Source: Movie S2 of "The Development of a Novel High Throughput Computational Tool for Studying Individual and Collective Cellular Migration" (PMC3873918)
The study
The authors built Pathfinder, software that tracks fluorescent nuclei in time-lapse movies and reports the speed, direction and turning of many cells, and tested it on two cultured human cell lines given growth factors.

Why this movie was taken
It shows the low-density assay on HaCaT cells (plated at about 300 cells per square mm), one of the data sets for tracking. The cells stably express mCherry-histone H2B, so the white spots on black are nuclei; cell bodies and edges are not labelled. Three labelled panels: Mock (top left), TGF-Beta (top right, 100 pM) and EGF (bottom right, 100 nM); the bottom left area is blank. Widefield fluorescence, 10x objective, 37°C, one frame every 7 min, 300 frames; the printed clock (h:min) runs from 00:00 to 34:53, apparently time after ligand addition. No scale bar is visible; acquisition was 1.314 µm per pixel, but the movie may have been resized.

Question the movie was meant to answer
How do the cells move over time in each of the three conditions, and do the conditions differ?

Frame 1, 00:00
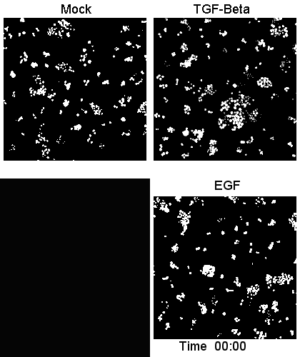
HaCaT cells are human keratinocytes that normally hold together as epithelial islands, with cadherin junctions and desmosomes linking neighbours while integrins and actin-driven lamellipodia pull on the substrate. A cell's movement therefore reflects a balance between crawling and cohesion. Only chromatin is labelled here, through mCherry-H2B, so each nucleus stands in for its cell's position, and junctions and protrusions must be inferred.

The experiment pushes on that balance. In other work on keratinocytes, EGF acts through its receptor, ERK and PI3K to promote protrusion, loosen islands and often drive division, within minutes to hours. TGF-beta signals largely through Smad2/3 and transcription, slowing proliferation and, over many hours, favouring migration and partial epithelial-mesenchymal change.

At time zero the cells in all three conditions are in the same general state: scattered singles, pairs and small groups, with some larger islands and much open substrate between them. In several islands, including a compact one near the middle of the EGF field, nuclei sit so close that they merge at this resolution, suggesting tightly packed cells. The TGF-beta field happens to contain the largest colony, a plating difference rather than a response. Free space allows movement everywhere, but one frame cannot show speed.

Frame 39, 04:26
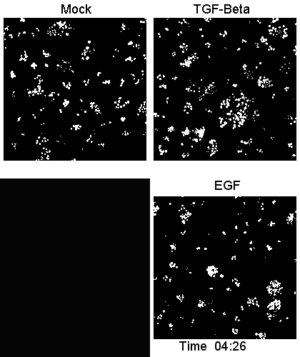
EGF-treated keratinocytes are the first to respond visibly, and they do so as cohesive groups. The long island near the right edge draws its ends together within about two to three hours, becoming a dense, rounder mass. Its nuclei then spread apart again as the group shifts toward the neighbouring island below. The tailed island near the upper left also packs tightly within the first hour and later loosens, leaving a few tail cells separated.

Nuclei converging this way suggest that neighbours stay mechanically linked while EGF receptor signalling probably raises actomyosin tension; renewed protrusion and softer junctions could explain the later loosening. Focus drift may alter how far nuclei merge, but not how a whole island changes shape. The central EGF island stays compact, and many single cells and pairs move little.

Mock and TGF-beta islands largely keep their places and shapes. For TGF-beta, this fits a slower, transcription-dependent response, though it cannot prove one.

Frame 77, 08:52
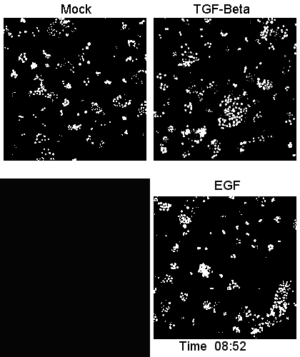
EGF-treated islands now fuse and are remodelled as one sheet. The two large islands near the right edge meet by about 06:40, and their nuclei become one continuous population. Over the next two hours this colony lengthens, one end reaching upward while cells at its lower end form a loose band toward small groups near the bottom. Cells probably made new cadherin contacts on meeting, then were stretched as protrusive cells at the margins pulled in different directions. Rapid rearrangement without full scattering suggests EGF loosens adhesion more than it abolishes it, though junctions are unlabelled. The central island also shifts sideways as a unit, while many small groups stay near their places.

TGF-beta-treated cells begin to rearrange too: a small lower-right group draws out into a thin chain by about 07:20, and an upper-left island spreads. This could be early loosening, but mock islands also spread modestly, so these few examples cannot establish a TGF-beta effect.

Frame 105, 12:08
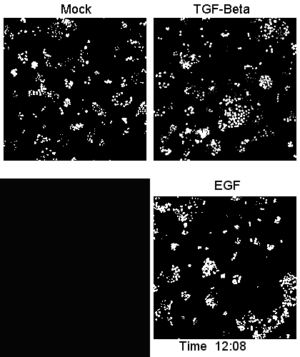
EGF-treated keratinocytes keep merging into larger, mobile collectives. The two upper-left islands close the gap between them and form one irregular population by about 10:30 to 11:05, while two small groups near the left edge also join. Repeated fusion suggests that cells can still form adhesions on contact while protrusions carry groups across open substrate. The right-hand colony bends into an arc as its upper part moves toward the field edge and its lower band broadens among neighbouring groups.

The central EGF island finally loosens, its merged nuclei becoming separable as it widens, probably through cell spreading; division could contribute. A small group nearby stretches into a line by about 09:55, then gathers again, suggesting that its links survive stretching. Many singles and pairs still travel little.

TGF-beta-treated islands rearrange without consistently dispersing: one right-hand island rounds up and the upper-left island partly repacks, weakening my earlier suggestion of early loosening. Mock islands mostly reshape in place.

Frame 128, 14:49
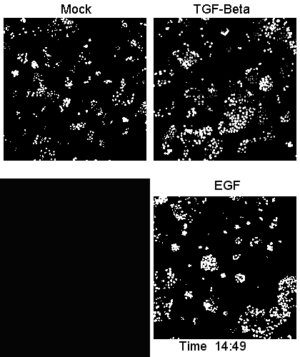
EGF-treated keratinocytes now spread within their colonies, and one merger comes apart. In the right-hand colony, the lower band widens into a broad sheet with sparse patches inside, its nuclei becoming more separate, while the arc to its upper arm persists. Cells at the margins are probably protruding outward while junctions transmit the pull inward. The central island becomes rounder, its nuclei still resolvable, and several small groups curl into rings, showing rearrangement without dispersal.

The upper-left population splits by about 13:30 into a corner group and a separate island, so the fusion I described there was not stable. New contacts can evidently fail under pulling, consistent with weakened adhesion.

TGF-beta-treated cells start to pull away from mock: their nuclei now move about one and a half times as far in 42 minutes, after hours of nearly matching it. The packed lower-left mass loosens into a band continuous with its neighbours, and the upper-left island broadens. A delay of about 12 hours fits a Smad-driven change in gene expression, though one field cannot prove it. Mock groups mostly reshape in place.

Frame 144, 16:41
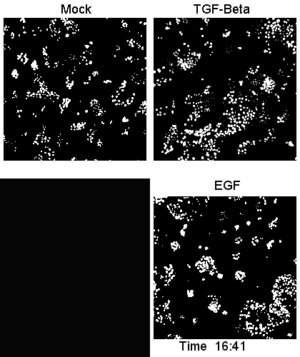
EGF-treated keratinocytes are now widening their colonies at the margins while staying connected. The upper arm of the right-hand colony broadens steadily into a full lobe that advances into open substrate. The lower band closes into a ring of cells around a sparse centre. Outward crawling at the edge, with neighbours holding on, could produce both shapes, though cells in the sparse centre may simply be flatter or out of focus. The central island shifts away from the small cluster beside it, yet extends a file of nuclei that reaches that cluster by about 15:45 to 16:06. This probably reflects adhesion on contact, but so recent a link may not last.

TGF-beta-treated cells merge too: the largest colony loosens and its lower end joins the neighbouring band by about 16:06, so fusion is not unique to EGF. The high local density here favours such contact, making a ligand effect hard to isolate. Mock groups still reshape in place, some opening slightly.

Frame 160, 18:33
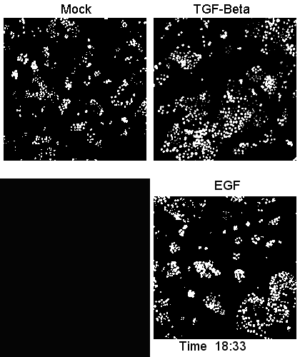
EGF-treated keratinocytes keep joining neighbours by contact, and the link I called tentative has held. The central island shortens its connecting file and draws in the adjacent cluster, so that by about 17:37 to 17:58 the two form one elongated mass. The island below stretches toward its small satellite and takes it in over the same period, loosening as it does. New junctions probably carry tension between the groups, although crawling by either partner could also close the gap. The upper-left island spreads back toward the corner group until their nuclei intermingle, suggesting that the earlier separation was reversible. The right-hand colony keeps its ring around a sparse centre, consistent with outward pull at the margin, while most small groups barely travel.

TGF-beta-treated cells now move about twice as far as mock cells, and neighbours mostly share a direction, so the added movement is collective. The lower-left band extends into a broad sheet continuous with the groups around it, although its middle stays densely packed. Mock islands loosen slightly but largely stay in place.

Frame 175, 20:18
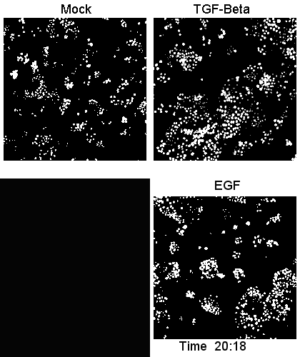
EGF-treated keratinocytes keep remodelling through uneven contraction and spreading, and the central merger proves incomplete. The main island rounds up while the cluster it had drawn in condenses into a tight knot at its edge by about 20:04, held by only a narrow contact. Each group probably contracts under its own actomyosin tension faster than the new junctions can blend them, so I overstated that fusion. The island below also becomes more compact, retaining its satellite. In the right-hand colony, the upper lobe draws toward the field edge and its inner margin retreats, while cells below fill in beside the ring, which shifts upward with its sparse centre intact. Pull is evidently being redistributed within a connected sheet.

TGF-beta-treated cells still behave collectively: the dense right-hand island loosens and nearly joins its neighbours, while the upper-left island rounds.

Most mock groups hold position, but the ring-shaped group on the right flattens toward a row, so rearrangement does not require added ligand.

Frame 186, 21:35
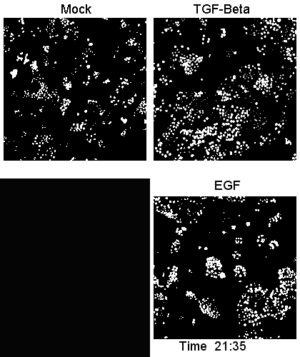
EGF-treated keratinocytes are sending part of a colony toward a neighbour again. The island below the central one extends a tapering front of nuclei that nearly reaches the compact cluster at its upper left by about 21:07 to 21:35. The cluster hardly moves, so the island's leading cells are probably crawling ahead while junctions draw others behind them; actual contact cannot be seen with a nuclear label. The central island narrows and shifts slightly toward its knot, which stays attached but unblended, so that partial merger is stable for now. In the right-hand colony, the upper lobe keeps contracting toward the field edge, while nuclei occupy more of the ring's formerly sparse centre. Inward crawling could fill it, as could previously faint cells becoming visible.

TGF-beta-treated cells also travel as groups: the upper-left island tapers into a wedge and heads as a unit toward the lower sheet, while cells of the right-hand island stream toward the middle of the field. Gaps open within the lower sheet without obvious scattering. Mock groups barely change position over the same interval.

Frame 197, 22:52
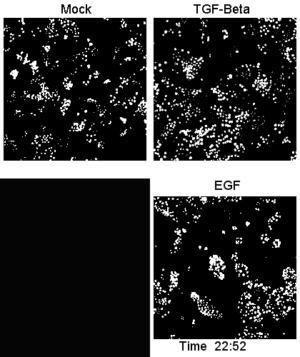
EGF-treated keratinocytes complete the approach described last time. The tapering front of the lower island meets the compact cluster by about 21:49 to 22:10, and the two form a teardrop with the cluster as its dense head. The head then shifts slightly toward the island while nuclei at the far end fan apart. The new contact therefore probably carries tension, and the cluster is no longer just a stationary target, although its own crawling could also explain the shift. The central island narrows and leans over its knot until their boundary is hard to see, so blending may be starting after all. Two small left-hand groups draw into one near-continuous file, and one curled group on the right closes into a tighter ring. Nuclei stay scattered through the large colony's formerly sparse centre.

TGF-beta-treated cells close a gap from both sides: the upper-left island keeps moving toward the lower sheet, fraying at its margins, while cells below it stream up to meet it. The lower sheet's packed nuclei separate at the same time, consistent with spreading or weaker cohesion. Mock groups largely hold position.

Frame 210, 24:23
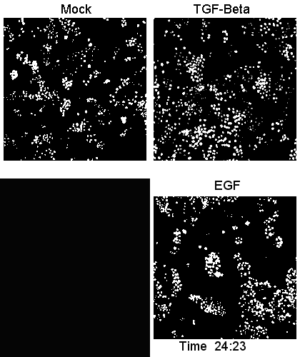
EGF-treated keratinocytes are stretching the newest merger along its axis. The compact cluster at the head of the teardrop loosens into a short file of nuclei by about 23:34 to 23:55 while the island's far end extends the opposite way, and the connection persists. Opposed crawling at the two ends, transmitted through junctions, could draw out the cluster, though its cells may simply be spreading. The central island shifts sideways and its nuclei become more separable, yet its knot stays dense and distinct, so the blending I suggested last time is not supported.

A small upper-right group moves up to the file above it, forming one chain by about 23:55, while the curled group beside it stays a separate tight ring. The curled group above the right-hand colony meets the colony's margin, linked by a line of nuclei from about 23:20. The left-hand file shortens and leaves a few cells behind. In the right-hand colony, nuclei gather below a gap that reopens, so the sparse centre was not permanently filled.

The TGF-beta-treated upper-left island and the cells below it stream sideways together, a coherent flow rather than simple broadening. Mock groups move little, although one on the right opens into a ring.

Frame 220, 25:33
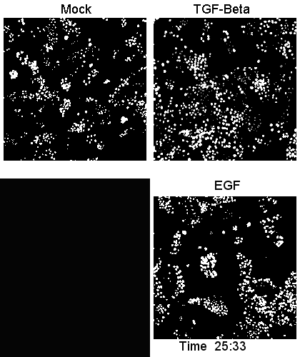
EGF-treated keratinocytes finally absorb the knot into the central island. The knot stays dense until about 24:44, then loosens between 24:58 and 25:19 into separate nuclei lying along the island's lower end, while the island shifts slightly and becomes blunter. The knot's cells are probably relaxing and spreading as their contacts with the island mature, so two groups with different tension begin to act as one; flattening alone could also make the nuclei separable. This took over five hours from the knot's condensation, so contact and blending are clearly different steps.

Above the right-hand colony, a further small group draws into the group already linked there, so that by about 25:05 to 25:19 one column runs into the colony's upper-left margin, while the sparse centre remains. The teardrop keeps its head almost fixed as its body moves away, consistent with continued stretching across an intact link.

TGF-beta-treated cells stream into the space below the upper-left island, moving about twice as far as mock cells and making the population more continuous. Most mock groups hold position, though the right-hand ring flattens toward a diagonal band.

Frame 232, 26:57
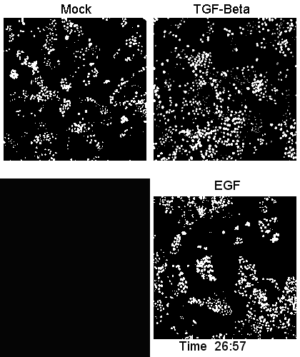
EGF-treated keratinocytes in the central island now move with the former knot's cells as one group. The island shifts gradually away from the right-hand colony, changing from an oval to a wedge whose broad side leads while the former knot's cells trail as a tapered tail. Protrusive cells on the leading side are probably pulling the others through junctions. That the tail follows without detaching supports real mechanical integration, though its cells could also be crawling.

The right-hand colony redistributes its cells: the column at its upper left broadens, while the bridge above the sparse centre thins into a narrow arc, perhaps stretched between diverging masses. The teardrop's body keeps lengthening away from its nearly fixed head. The upper-right chain instead draws up into a compact cluster, and the curled group beside it closes into a knot, so contraction and spreading still coexist.

TGF-beta-treated cells keep moving collectively, about twice as far as mock cells: the upper-left island backs away from the lower sheet while the right-hand island shifts toward the middle. Two mock groups right of centre stay joined by a thin file, so links between groups do not require added ligand.

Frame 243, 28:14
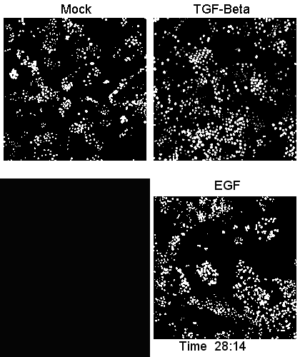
EGF-treated keratinocytes bridge another large gap: the teardrop's advancing body reaches the right-hand colony. Its far end fans across the open strip from about 27:11, and by about 27:46 to 28:14 its nuclei run almost continuously into the colony's lower margin. The head stays nearly fixed, so the group is stretched between its old attachment and the new contact. Leading cells probably crawl while junctions pay out the cells behind them. The colony's nearby edge may also have spread to meet them, and junctions there cannot be seen.

The central island stops advancing. It draws its tapered tail in and becomes rounder as it shifts slightly back, so the front I inferred last time was short-lived, although the former knot's cells remain integrated. The upper-right knot loosens as its group spreads outward.

TGF-beta-treated groups shift in different directions, still about twice as far as mock cells: the upper-left island draws away from the lower sheet, whose larger part slides sideways. In mock, the thin file thins to a gap, though its faint nuclei may only have dropped out of the display, while most groups hold position.

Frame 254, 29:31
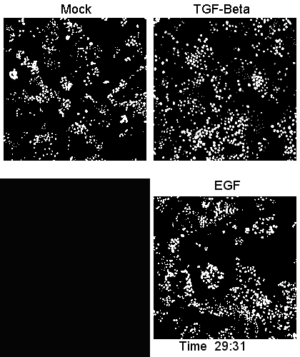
EGF-treated keratinocytes keep the new bridge, and cells now converge on it from both sides. The teardrop's nuclei thin out near the middle and crowd where its body enters the right-hand colony. Bridge cells at that end still move toward the colony, while cells in the colony's lower part have turned to move out toward the bridge. The contact therefore outlasts its first hour, and the crowding probably reflects opposed crawling as much as tension. Above it, the colony's upper-left lobe thins and tapers toward open substrate as nuclei spread along its base.

The central island rounds further and loosens, its nuclei separating around a sparser middle. It drifts slowly toward the colony, reinforcing that its earlier leading front did not last. The left-hand file advances in the same direction as a curved column, so linked cells can move broadside as a unit.

In TGF-beta, the upper-left island broadens and its nuclei separate, while the dense right-hand island packs slightly tighter and travels as a unit toward the top of the field. Packing differs between islands, but both move, and neighbours share direction far more than in mock. Mock groups mostly hold position.

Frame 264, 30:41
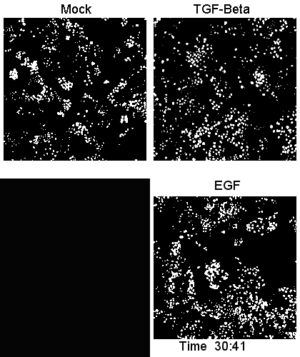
EGF-treated keratinocytes in the central island gather again on one side. The loosened ring from last time becomes a crescent by about 30:20 to 30:41, with nuclei crowding along its upper and far side and only a few left facing the right-hand colony. Contraction among the crowded cells probably outpaces spreading, although shifting cell height could also make nuclei overlap. The gap to the colony narrows as the island drifts and colony cells extend toward it, but nuclei alone cannot show contact.

The bridge persists, but traffic along it reverses: colony cells and most bridge cells now stream away from the colony, toward the teardrop's head, which itself edges toward them. The bridge therefore broadens into a patchier band and is being compressed and filled more than stretched. The left-hand column keeps advancing broadside, and the upper-right group gathers into a compact oval.

TGF-beta-treated cells still move nearly twice as far as mock cells, with the right-hand island and the old large colony both travelling toward the top of the field. In mock, one right-hand row draws toward the field edge, so local contraction occurs without added ligand, while most groups stay put.

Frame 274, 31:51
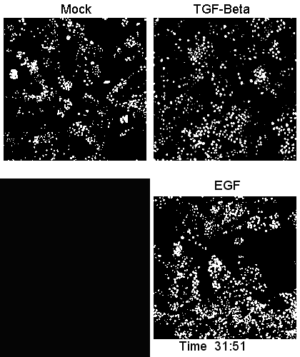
EGF-treated keratinocytes close the gap between the central island and the right-hand colony. Nuclei on the island's near side spread toward the colony as colony cells fan out to meet them, and by about 31:16 to 31:51 they form an almost continuous, loose population. The crescent meanwhile breaks up: most of its nuclei gather into a dense upper mass that shifts away from the sheet below, while those at its lower end form a small knot, with only sparse nuclei between. The crowded cells probably keep contracting while their neighbours are drawn into new contacts, so one island is pulled into parts with different tension. Independent crawling could produce the same pattern, and nuclei alone cannot prove junctions.

Below, the colony keeps streaming along its base toward the left-hand column, which continues its broadside advance in the opposite direction. The upper-right oval thins in its middle and begins to form two clusters, so its gathering was brief.

TGF-beta-treated cells are among their most mobile, covering about two and a half times the mock distance: the upper-left island and old large colony drift together toward the top of the field. Mock groups stay in place, with the leftmost island packing tighter.

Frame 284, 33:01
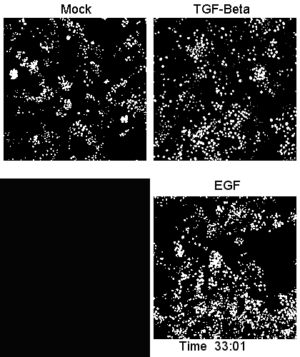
EGF-treated keratinocytes now move as one organised stream. Lower-colony cells run along the base toward the left-hand side, while those around the former bridge and central island turn toward open substrate at the top. The island's upper cells lead as a dense cap, trailing a loose skirt of nuclei, and the sheet behind them follows at nearly the same pace, so the cap is not separating. The small knot at its lower end loosens from about 32:26, and by 33:01 its nuclei are dispersed among those of the colony. Its cells probably relaxed and spread as new neighbours engaged them. Shared direction over this distance suggests that contacts coordinate crawling, though nuclei cannot show the forces.

The left-hand column keeps advancing broadside, narrowing the strip between it and the island. The groups along the top shift the same way, and the upper-right oval persists as two clusters. A small ring nearby stays fixed, so this is cell movement rather than stage drift. In the lower colony, gaps open between regrouping nuclei.

TGF-beta-treated cells also keep travelling, much of the field drifting toward the top over twice the mock distance. Mock groups stay put, though one compact right-hand group rounds up.

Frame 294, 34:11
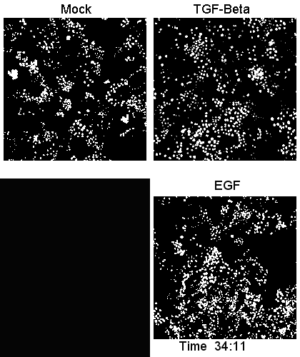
EGF-treated keratinocytes end the left-hand column's long broadside advance by joining it to the former central island. The strip between them narrows steadily, and from about 33:36 to 33:50 the column's upper end meets the island's lower left, forming one slanting band by 34:11. As it joins, the column turns with the stream toward open substrate at the top. The dense cap still leads that way while opening into a tapered peak, its nuclei becoming separable and trailing into the band. Its cells probably relax and spread as neighbours engage them, though flattening alone could separate the nuclei. The packed state was therefore brief, but the cap has kept its lead, and the sheet has followed it.

Behind the column, other cells line up into a thin, winding file, perhaps stretched in its wake. The colony's upper right margin edges into open substrate.

TGF-beta-treated cells loosen slightly in the lower sheet while its larger part keeps drifting toward the top of the field, again about twice as far as mock cells move. Mock groups keep their places, although one right-hand row curls into an arc.

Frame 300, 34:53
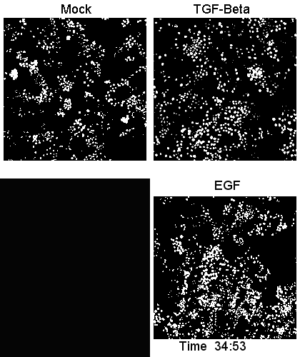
EGF-treated keratinocytes end the movie still streaming as a connected sheet. The former cap keeps advancing toward open substrate; its tapered peak becomes blunter and broader by 34:46 to 34:53 while staying continuous with the band below, as expected if neighbours share its tension, though the cells may simply be flattening. The winding file behind straightens and bunches into clumps. In the lower colony, nuclei keep regrouping around gaps, and the small fixed group above opens into a clearer ring without travelling.

TGF-beta-treated nuclei still cover about twice the mock distance over these 42 minutes, although their islands keep their outlines.

Across the whole movie, EGF cells move most from the first hours and keep gaining speed. TGF-beta cells match mock at first, then rise from about 12 hours to roughly twice its movement or more, while mock does not speed up. Under both ligands neighbours come to share direction, so movement is collective, consistent with stronger crawling across adhesive contacts. Resolved nuclei increase in all fields, probably mostly by division, though cells entering or separating add some. The fields are single, and junctions and signalling remain inferred.

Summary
HaCaT keratinocytes move by balancing crawling on the substrate against adhesion to neighbours; H2B-labelled nuclei report only where the cells are. At 00:00 all three fields hold islands and singles on open substrate.

EGF-treated islands contract, spread and fuse from the first hours. By 16:41 one large colony has a ring of cells around a sparse centre. The lower island becomes a teardrop by 22:52, lengthens, and bridges to that colony by about 28:14. The central island joins at about 31:16 to 31:51 and the left-hand column by 34:11. From about 32 hours the connected population streams along the colony's base and turns toward open substrate. EGF probably raises protrusion and makes junctions more changeable without abolishing them; in HaCaT monolayers the related ligand HB-EGF raises traction and migration speed (PMC13290391).

TGF-beta-treated cells move like mock cells at first, then increasingly from about 12 hours. Their colonies loosen, merge and drift as groups, filling much of the field by 24:23, though two dense islands persist. Mock islands loosen and reshape, but mostly keep their places to 34:53.

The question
Yes, within these three fields the conditions differ. Over about 2 h 20 min late in the movie, tracked nuclei shift by a median of roughly two nearest-neighbour spacings under EGF, just over one under TGF-beta and under half in mock, where the value is near the detection limit. Mock is almost unchanged from the early hours, whereas the other two have risen about threefold. EGF already exceeds mock in the first four hours. Neighbours share direction strongly under both ligands late on and only weakly in mock, so TGF-beta adds collective drift rather than individual scattering. The companion movie of HaCaT sheets agrees for EGF: the treated sheet crosses the open space while the mock edge advances little. Each condition here is one field and TGF-beta began with the largest colony, so replicates are needed. Dense late EGF tracks may underestimate speed.

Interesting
First, EGF-treated groups converge, and the large colony itself turns toward the incoming cells from about 28 to 29 hours. They could follow substrate tension or secreted cues, or simply meet by chance. I am unsure. Comparing headings with randomised paths, then varying substrate stiffness or medium flow, would test this.

Second, a small EGF-treated group stays nearly fixed for the whole movie while neighbouring groups travel, yet grows from about two resolved nuclei to about eight, probably by division. Proliferation and travel can evidently be uncoupled. Its cells may adhere strongly to matrix or lack the contacts that coordinate crawling; an ERK reporter followed by paxillin staining could distinguish these.

Third, after about 22 hours the number of resolved nuclei rises by about 5 to 7% under TGF-beta, against about 35% in mock and 55 to 65% under EGF. This fits delayed growth arrest: in HaCaT cells given a similar TGF-beta1 dose without serum, p15 and p21 are up at 24 hours and peak at 48 (PMC7017124). Cells leaving the field or overlapping could also flatten the count, so my confidence is moderate. A cell-cycle reporter and a TGF-beta receptor inhibitor would test it.

